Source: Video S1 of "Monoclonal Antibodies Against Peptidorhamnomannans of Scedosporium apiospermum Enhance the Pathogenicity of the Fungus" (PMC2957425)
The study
The authors made mouse monoclonal antibodies against peptidorhamnomannan, a glycopeptide on the surface of S. apiospermum, and tested how they affect the fungus, its interaction with macrophages in culture, and infection in mice.

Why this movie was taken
It follows live J774.16 cells (a mouse macrophage-like line) together with S. apiospermum conidia (spores). Macrophages were plated on polylysine-coated coverslip-bottom dishes, given conidia at 5 per macrophage, left 1 h for phagocytosis, washed once and given fresh medium. The text indicates conidia without antibody, but the caption does not state this. Single greyscale panel, no fluorescent marker described; inverted microscope, 10×, 37°C, 5% CO2. Images were taken every 10 min; the file has 194 frames, about 97 of them distinct, so many are repeats. No clock or scale bar is visible in the frames supplied, and total duration is not stated.

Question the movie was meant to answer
What happens to the macrophages and to the fungus over time when they are kept together?

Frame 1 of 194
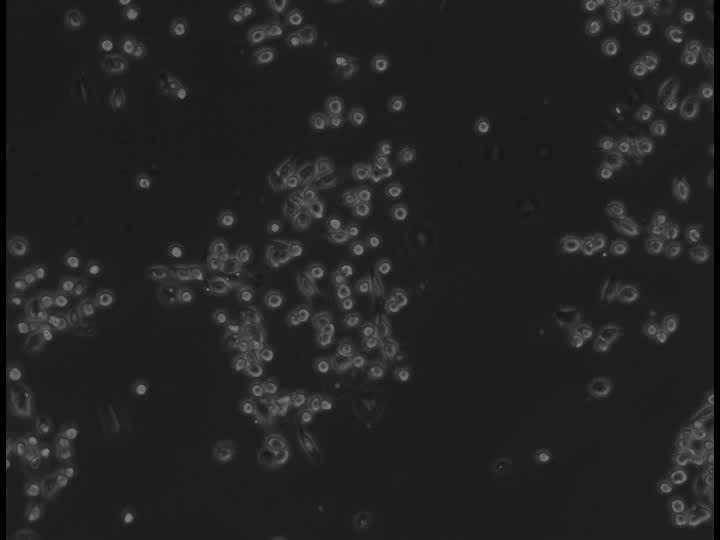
Two living populations share this dish: J774.16 macrophages and the conidia of *S. apiospermum*, which are dormant, thick-walled spores. A macrophage normally binds a spore through receptors that recognise its wall sugars and glycopeptides, wraps it in membrane and encloses it in a phagosome, where acid, oxidants and enzymes attack it. In other moulds, a spore that survives this can swell, push out a germ tube and extend into a hypha that may pierce its host or grow too long to be enclosed. The movie tests which side prevails once an hour of uptake has passed and one wash has removed some of the loose spores.

At this point the macrophages dominate and look largely intact. Many are compact, rounded and refractile, typical of loosely attached J774-type cells, while others have flattened and stretched out on the polylysine, so adhesion is uneven. They sit in clusters separated by bare substrate, leaving room for either partner to expand. No germ tubes or hyphae are visible, so the fungus is probably still in spore form. A few tiny bright specks beside or on the cells could be conidia or debris; without a label at 10×, I cannot tell ingested spores from attached ones or from the macrophages' own granules.

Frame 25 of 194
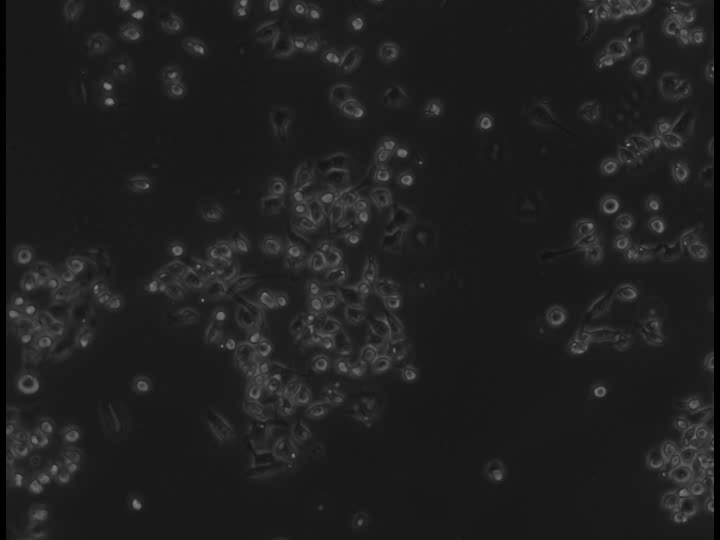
The macrophages are spreading, crawling, packing together and dividing, and so far the fungus has not visibly hindered them. If each distinct image is 10 min apart, this interval is roughly two hours. More of the cells in the clusters have gone from round and refractile to flat, angular or spindle-shaped, and some on the sparser side have put out long, phase-dark processes. Such spreading probably reflects integrin adhesion to the coated glass and actin-driven protrusion; recovery from plating and washing could explain it as well as a response to spores. In the central group, cells rearrange and narrow the bare gap between its arms, while several isolated cells stay round and almost in place. A round, ring-like macrophage near the left-hand group splits into two equal bright cells within 10 min, a clear division, so the fuller look of the culture comes partly from proliferation as well as migration and flattening.

No unmistakable hypha is present; a long dark process that briefly bridges the central group disappears again, as a macrophage extension would. Tiny bright specks persist among the cells. One, an oval refractile body beside a macrophage in the sparser group, looks more rod-like toward the end of the interval. A swelling or turning spore could look like this, so fungal survival remains unresolved.

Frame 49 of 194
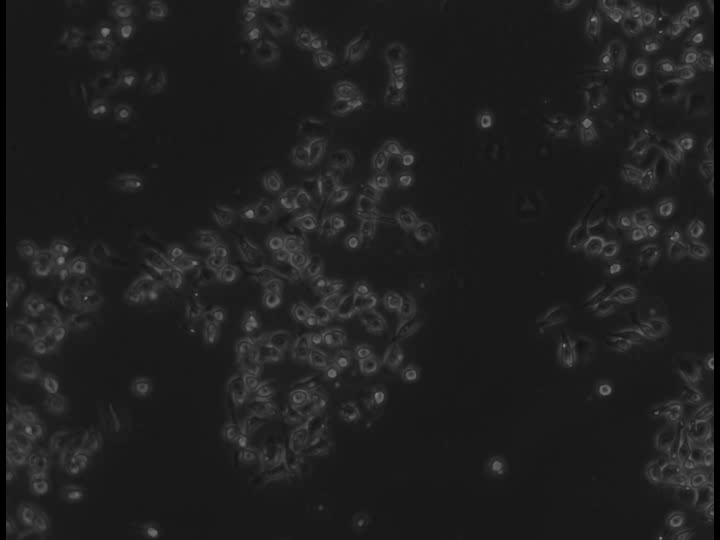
The first spores are now germinating, while the macrophages keep crawling and dividing. In the sparser group opposite the central cluster, the oval refractile body I noted earlier stays attached to a moving macrophage, gains a thin dark tail, then lies free as a pin-shaped germling: a bright spore head with a straight germ tube about two macrophage widths long by frame 47. A second pin-headed germling appears nearby, and a thin dark line crossing the upper central cluster keeps its place from about frame 39. This is roughly 3 to 4 h into the movie, plus the hour of uptake. Without host cells, about 95% of *S. apiospermum* conidia germinate within 4 h in similar medium at 37°C and 5% CO2 (PMC4957502), so these spores are not greatly delayed. Whether the first was ever enclosed cannot be told.

The macrophages show no harm. Neighbours exchange places, and cells between the central cluster's left arm and main body move away, reopening substrate there. At least three cells round up and split into equal pairs, which is clear division.

Not every dark line is fungal: the long process in the sparser group fades and is lost as cells rearrange, while another projection appears pointing another way, which suits actin-based protrusion better than a walled tube.

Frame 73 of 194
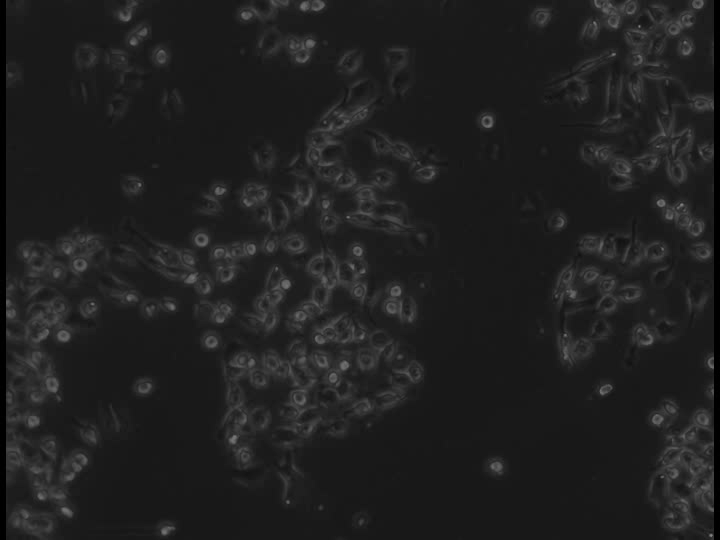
The germ tubes are lengthening and the macrophages are being drawn out along them. By about six hours in, at 10 min per distinct image, many macrophages are long, straight and narrow, singly or in files along the upper central cluster, across its link to the left-hand group, and in the opposite group. Several of these forms have a tiny bright spore at one end and a dark tube running out from it. On the open side of the central cluster, one such tube reaches about four macrophage widths while its spore stays almost fixed, and the second germling in the opposite group also extends. The thin line in the central cluster persists while cells rearrange around it. Straightness is therefore imposed, at least in part, by stiff fungal tubes.

Macrophages already seem to move them: one germling in the opposite group slides lengthwise by about two cell widths in 20 min, spore end first, with its tip following. At that group's edge, a macrophage holding several refractile bodies, probably spores inside or on it, keeps a straight dark process fixed at one end, and fine tubes begin to show at the other.

Most macrophages still move and look intact. Rounded cells briefly gather as a quartet in the central gap and then disperse, possibly after divisions. The most isolated cells stay compact and nearly stationary.

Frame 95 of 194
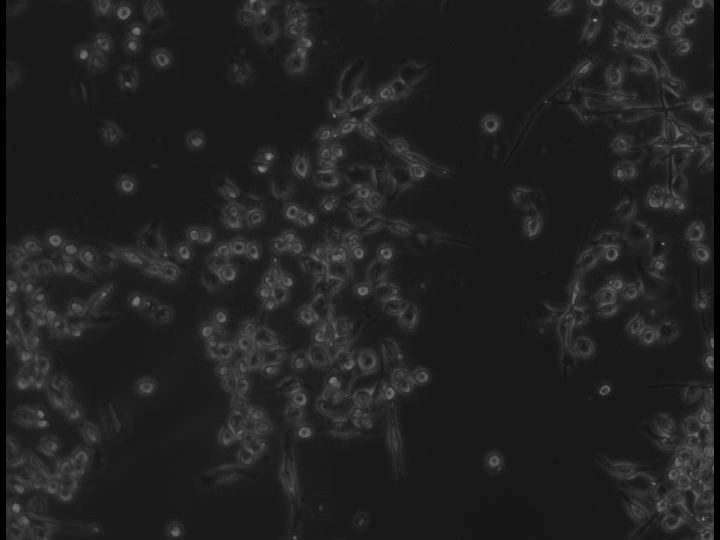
The fungus is now growing as hyphae out of the macrophage groups and into open ground. In the opposite group, a thin, gently curved filament advances several cell diameters into bare substrate in about an hour, while other straight, dark filaments cross within the group. A second tip leaves the central cluster, and both advance at roughly three macrophage widths per hour. Continuous one-way elongation fits a walled hypha extending at its tip. From the edge macrophage that held several refractile bodies, three dark tubes fan out, so more than one spore there has survived; whether they were enclosed or only attached cannot be told.

Macrophages line up along the filaments like beads, probably gripping the wall and attempting uptake of something too long to enclose. With *Candida albicans*, macrophages hold such part-engulfed hyphae with an actin cuff (PMC5897098). Small germlings can still be carried: a spindle macrophage leaves the opposite group with a bright spore at its rear and crosses several cell widths of bare substrate. Below the central cluster, narrow cells lengthen outward in straight lines, one with a bright spore moving outward at its far end, so they are probably stretched along tubes.

Most macrophages remain intact and motile, and at least two divide, so containment is failing without widespread death.

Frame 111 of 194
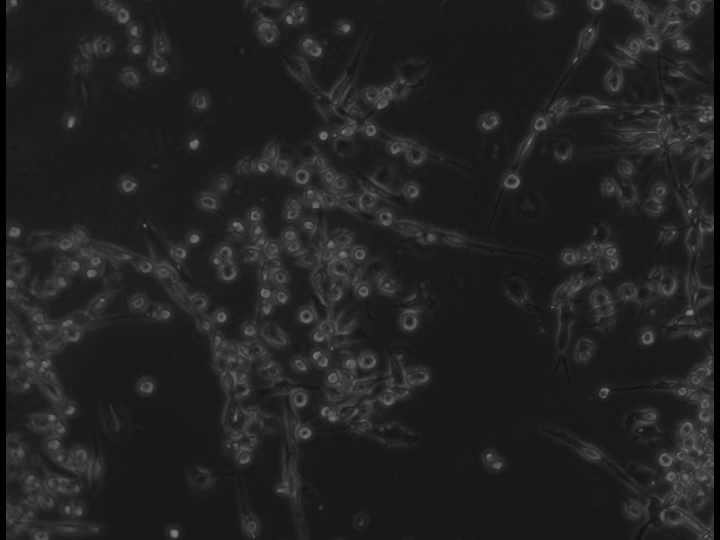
The hyphae keep lengthening at their tips, and macrophages are using them as tracks. The filament that crossed bare substrate beside the opposite group has added a few more cell diameters in about 80 min. Macrophages now straddle it, including one that probably came from the nearby isolated pair, yet its tip has grown on past them, so attachment has not stopped extension. In the lower corner on that side, another straight filament has grown out to a nearly stationary round macrophage, which shows the fungus can bring about contact by itself.

A file of macrophages leaving the central cluster pushes further outward, and another now bridges it to the left-hand group in an almost continuous cord, probably along hidden hyphae. The persistent process at the edge of the opposite group ends in two prongs. Because several tubes already fanned out from that macrophage, these are more likely separate hyphae parting from a bundle than a branch.

One narrow cell below the cluster detaches and leaves the field with a thin dark filament running through it and ahead of it, so the macrophage is probably carrying a short hypha away. Two isolated round macrophages each become adjacent pairs, by division, so host cells remain viable as containment fails.

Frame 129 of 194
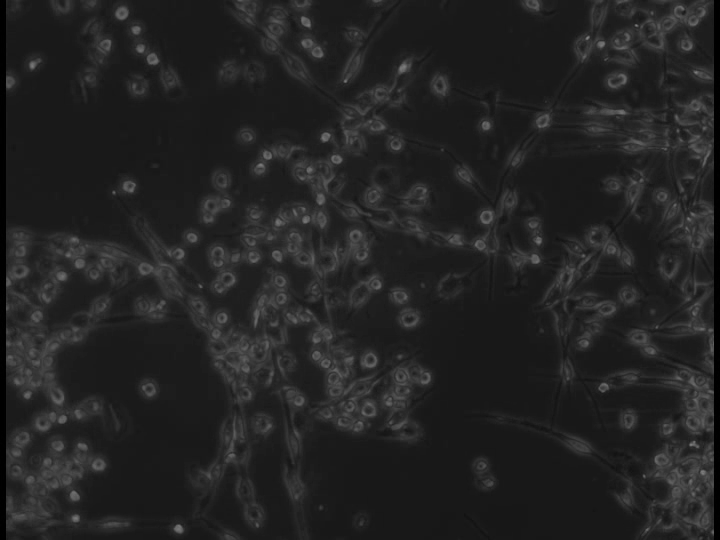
The fungus is turning separate hyphae into a network that spans the culture, while most macrophages still look intact. In about 90 min, at 10 min per distinct image, the hypha leading the file out of the central cluster crosses the filament descending from the opposite group, then reaches that group. A second hypha from the upper central cluster later meets the same descending filament. The first two continue past each other, so they probably overlap rather than fuse. Bare dark filament ahead of the leading macrophages supports my earlier inference of a hypha inside that file.

Growth at many tips is probably fed by polarised delivery of wall material. Both prongs at the edge of the opposite group lengthen independently and spread apart, as two hyphae leaving a bundle would, although a branch is not excluded. Parallel hyphae from the opposite group extend into open substrate. Macrophages follow: a rounded one slides along the descending filament toward the new crossing, while others stretch along the second hypha. They remain motile and attached, but this contact does not visibly stop extension.

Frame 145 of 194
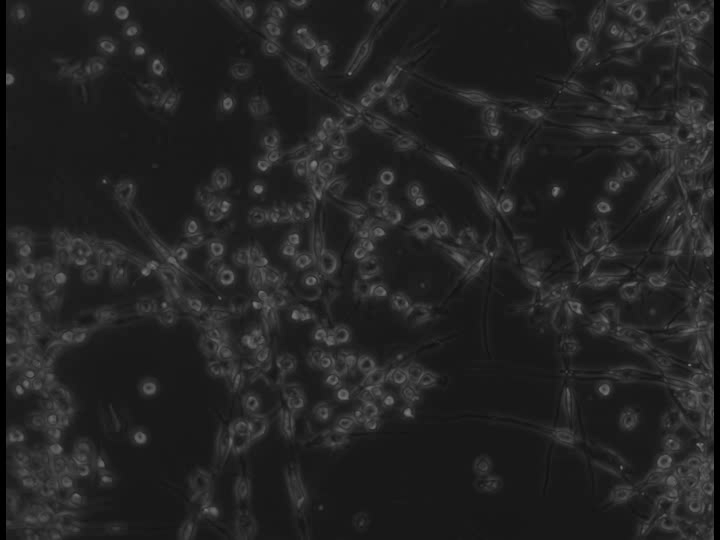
The hyphae continue to close the gaps between macrophage groups, and the macrophages now clearly move fungal filaments as well as follow them. One macrophage leaves the lower central cluster with a bright spore at its rear and a straight dark filament, about three to four cell widths long, held in front. It crosses the open gap to the opposite group in under an hour, more than ten cell widths per hour. Hyphal tips nearby advance at about three, and the filament keeps its length as it travels, so the cell is carrying it; growth alone cannot explain the movement.

Meanwhile, a hypha reaching from the lower part of the opposite group becomes part of a continuous arc to the underside of the central cluster; a second filament may have met it there. Both prongs at the edge of that group and the filament below the main crossing also lengthen into bare substrate. A rounded macrophage near the upper cluster flattens and stretches along another bridging filament, consistent with adhesion to its wall.

At the crossing, the filament beside the descending one swings away from the central cluster in a single 10 min step, then back toward it, while the nearby file of macrophages bunches and loosens. Pulling by attached cells probably explains this: macrophages use actin and myosin II to bend *Candida* hyphae (PMC8053999). Such pulling does not visibly stop the fungus. Most macrophages still look intact.

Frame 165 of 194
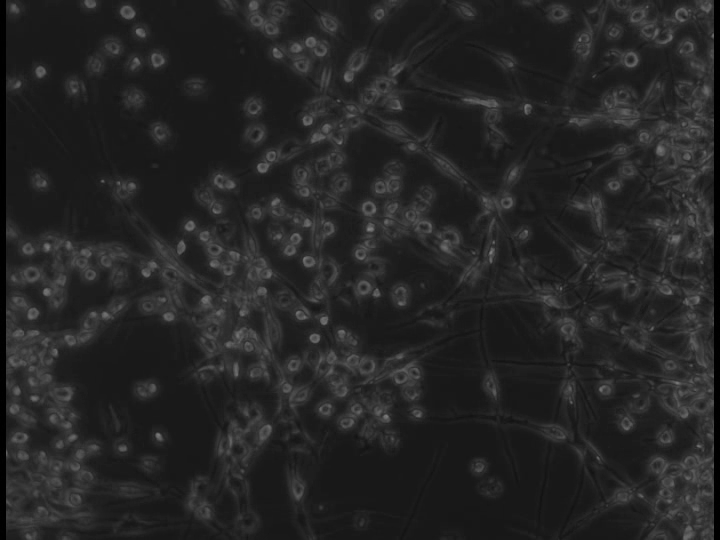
The fungus is now filling the remaining open ground, and the central macrophage cluster is itself threaded with hyphae. Over about 100 min, at 10 min per distinct image, the bare filament below the main crossing lengthens until it passes across the arc beneath it. A hypha from the lower cluster reaches that same filament, and another enters from below the field and extends toward the arc. Fine filaments also appear in the open area above the left-hand group, so growth there is no longer confined to the central and opposite groups.

Within the cluster, macrophages shift apart and many look rounder, exposing dark filaments between them. One exposed hypha curves and later straightens, probably pulled by attached cells or pushed by its own growth. A macrophage appears to leave the lower cluster's edge and is later stretched on the descending filament, so recruitment continues without visibly stopping extension.

Some of the rounding is mitotic. At least five macrophages across the field become smooth rings and then split into pairs, including one flat cell that rounded up only minutes before and one stretched along a filament, where a daughter spreads again. Other rounding may mean weakened adhesion or stress, but I see no clear wave of lysis.

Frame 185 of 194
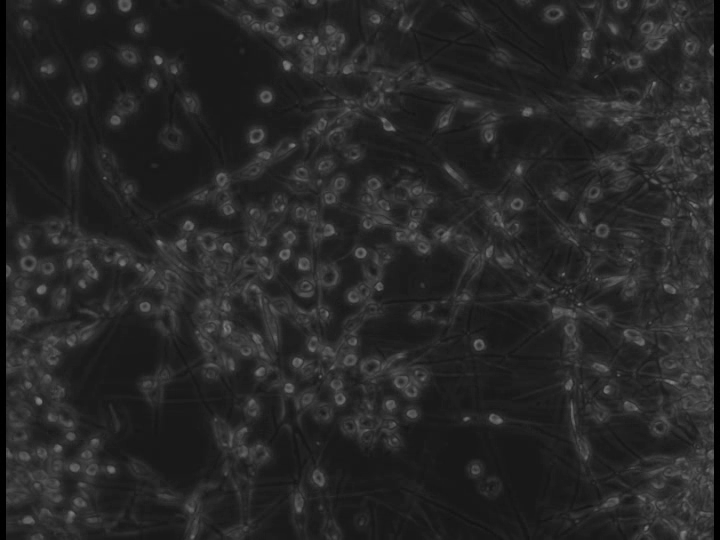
The fungus is thickening its network while the links between macrophages and hyphae are remade. Over about 100 min, at 10 min per distinct image, fine filaments multiply across most of the remaining gaps, including the bare patch inside the left-hand group and the area above it, where newly stretched macrophages line up along them. Another file of cells closes into a cord between the upper central cluster and the left-hand group, probably along a hypha.

Individual bridges are less permanent than my earlier notes implied. The descending filament below the main crossing disappears from its former line and its macrophage rounds up; later the arc is lost as the cell on it contracts. Hyphae could have been pulled aside or lifted out of focus, so this does not show fungal killing.

On the upper bridge, several flat macrophages shrink into bright, compact spindles that barely move. Weakened adhesion or early death could explain this, but most other macrophages still look intact.

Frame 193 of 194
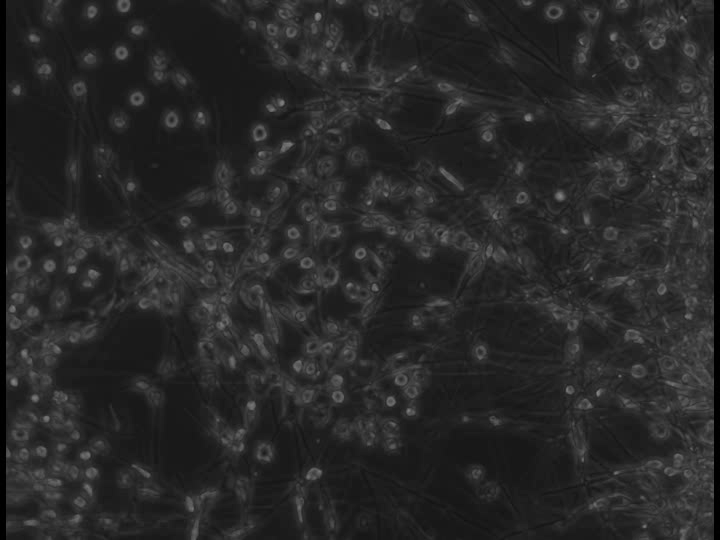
By the movie's end, the fungus has outgrown containment, yet many macrophages remain alive and are still dividing. In the last 40 min or so, a flat macrophage beside the upper central cluster that had rounded into a smooth ring splits into an adjacent pair within 10 min, as others have throughout the movie. This argues against a general toxic collapse of the host cells.

Contacts with hyphae keep changing. The cord between the upper central cluster and left-hand group comes apart as its upper macrophages contract into compact bodies, while cells at the central cluster's edge gather into another file toward the opposite group. Flat macrophages in the open area also round up into smooth rings; entry into division is as likely as release of their grip, but no split is seen before the movie stops. The straight, bright spindle on the upper bridge stays almost in place, so it may be dying or held along a hypha; without a viability marker, I cannot say.

The dense filament network persists: macrophages cling to and rearrange around hyphae too long to engulf, without visibly clearing them.

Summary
*S. apiospermum* spores survive beside or inside macrophages, germinate, and grow by tip extension into hyphae too long to engulf. Times assume 10 min per distinct image, counted from the first frame, after the 1 h uptake period.

At 0 h, J774.16 macrophages are mostly round and intact, and no hyphae are visible. Over about 4 h they spread, crawl, rearrange and divide, and by about 3.5 h (frame 43) the first germlings are visible as a bright spore with a thin dark tube. By about 6 h (frame 73), tubes several macrophage widths long run through the groups, and many macrophages are stretched along them. By about 8 h (frame 95), hyphae cross bare substrate, with tips advancing roughly three macrophage widths per hour. By 9 h (frame 111), macrophages line up along them while tips grow past. From 10.5 to 14 h, hyphae cross, bridge the cell groups and thread the central cluster; attached cells swing some filaments and carry short ones away whole. By about 16 h (frame 193), a dense network covers much of the field, although some gaps remain. Macrophages divide from the first hours to the last; at least 16 clear divisions are seen. Some cords come apart and some cells contract, but the network persists.

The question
The movie gives a partial answer. It clearly shows the fungus germinating and growing as hyphae despite macrophages: germlings by frames 43–49, hyphae in open ground by frames 95–111, and a network in frames 165–193. The first tubes appear about 4.5 h after spores were added. Without host cells, about 95% germinate within 4 h in similar medium (PMC4957502), so any delay looks modest, though strain and medium may differ. Macrophages first spread and move, then stretch along hyphae and pull on them, without visibly stopping the network's growth. No wave of lysis appears.

Uptake, escape from inside cells, killing of individual spores and macrophage death remain unresolved, because spores are barely visible at 10× and nothing is labelled. Without a fungus-only or antibody-treated comparison, macrophages could still be slowing growth, and this movie cannot show any antibody effect.

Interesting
1. Macrophages align on hyphae, bend them and carry short ones. Files form along filaments (frames 95–129). One macrophage crosses the gap carrying a spore and its straight tube several times faster than tips grow (frames 129–139), and a filament at the crossing swings out and back (frames 135–145). I am confident of the alignment and the carrying, moderately of active pulling as the cause of the swing. Carrying could spread the fungus between cell groups. Other work links bending of *Candida* hyphae to actin and myosin II (PMC8053999). Test by labelling actin and hyphal wall, then inhibiting myosin II or blocking wall-sugar receptors.

2. Changes in macrophages look local. In frame 193, cells in the sparsely colonised area above the left-hand group remain mostly round, while those on hyphae, including the few filaments that cross this area, are stretched. Contact may matter more than a diffusible signal, but uneven adhesion or spore number could explain this; confidence is low to moderate. Test with hyphae behind a permeable membrane, or conditioned medium.

3. Macrophages keep dividing among the hyphae. Round rings split into pairs throughout, including a macrophage that was stretched on a filament (frames 157–163) and one near the upper central cluster at the end (frames 187–189). Rounding is therefore not simply a sign of stress. Other cells shrink late into bright, nearly fixed spindles that may be dying or held by hyphae; confidence in division is high, in death low. Test with viability and caspase dyes, plus nuclear and hyphal labels at higher magnification.

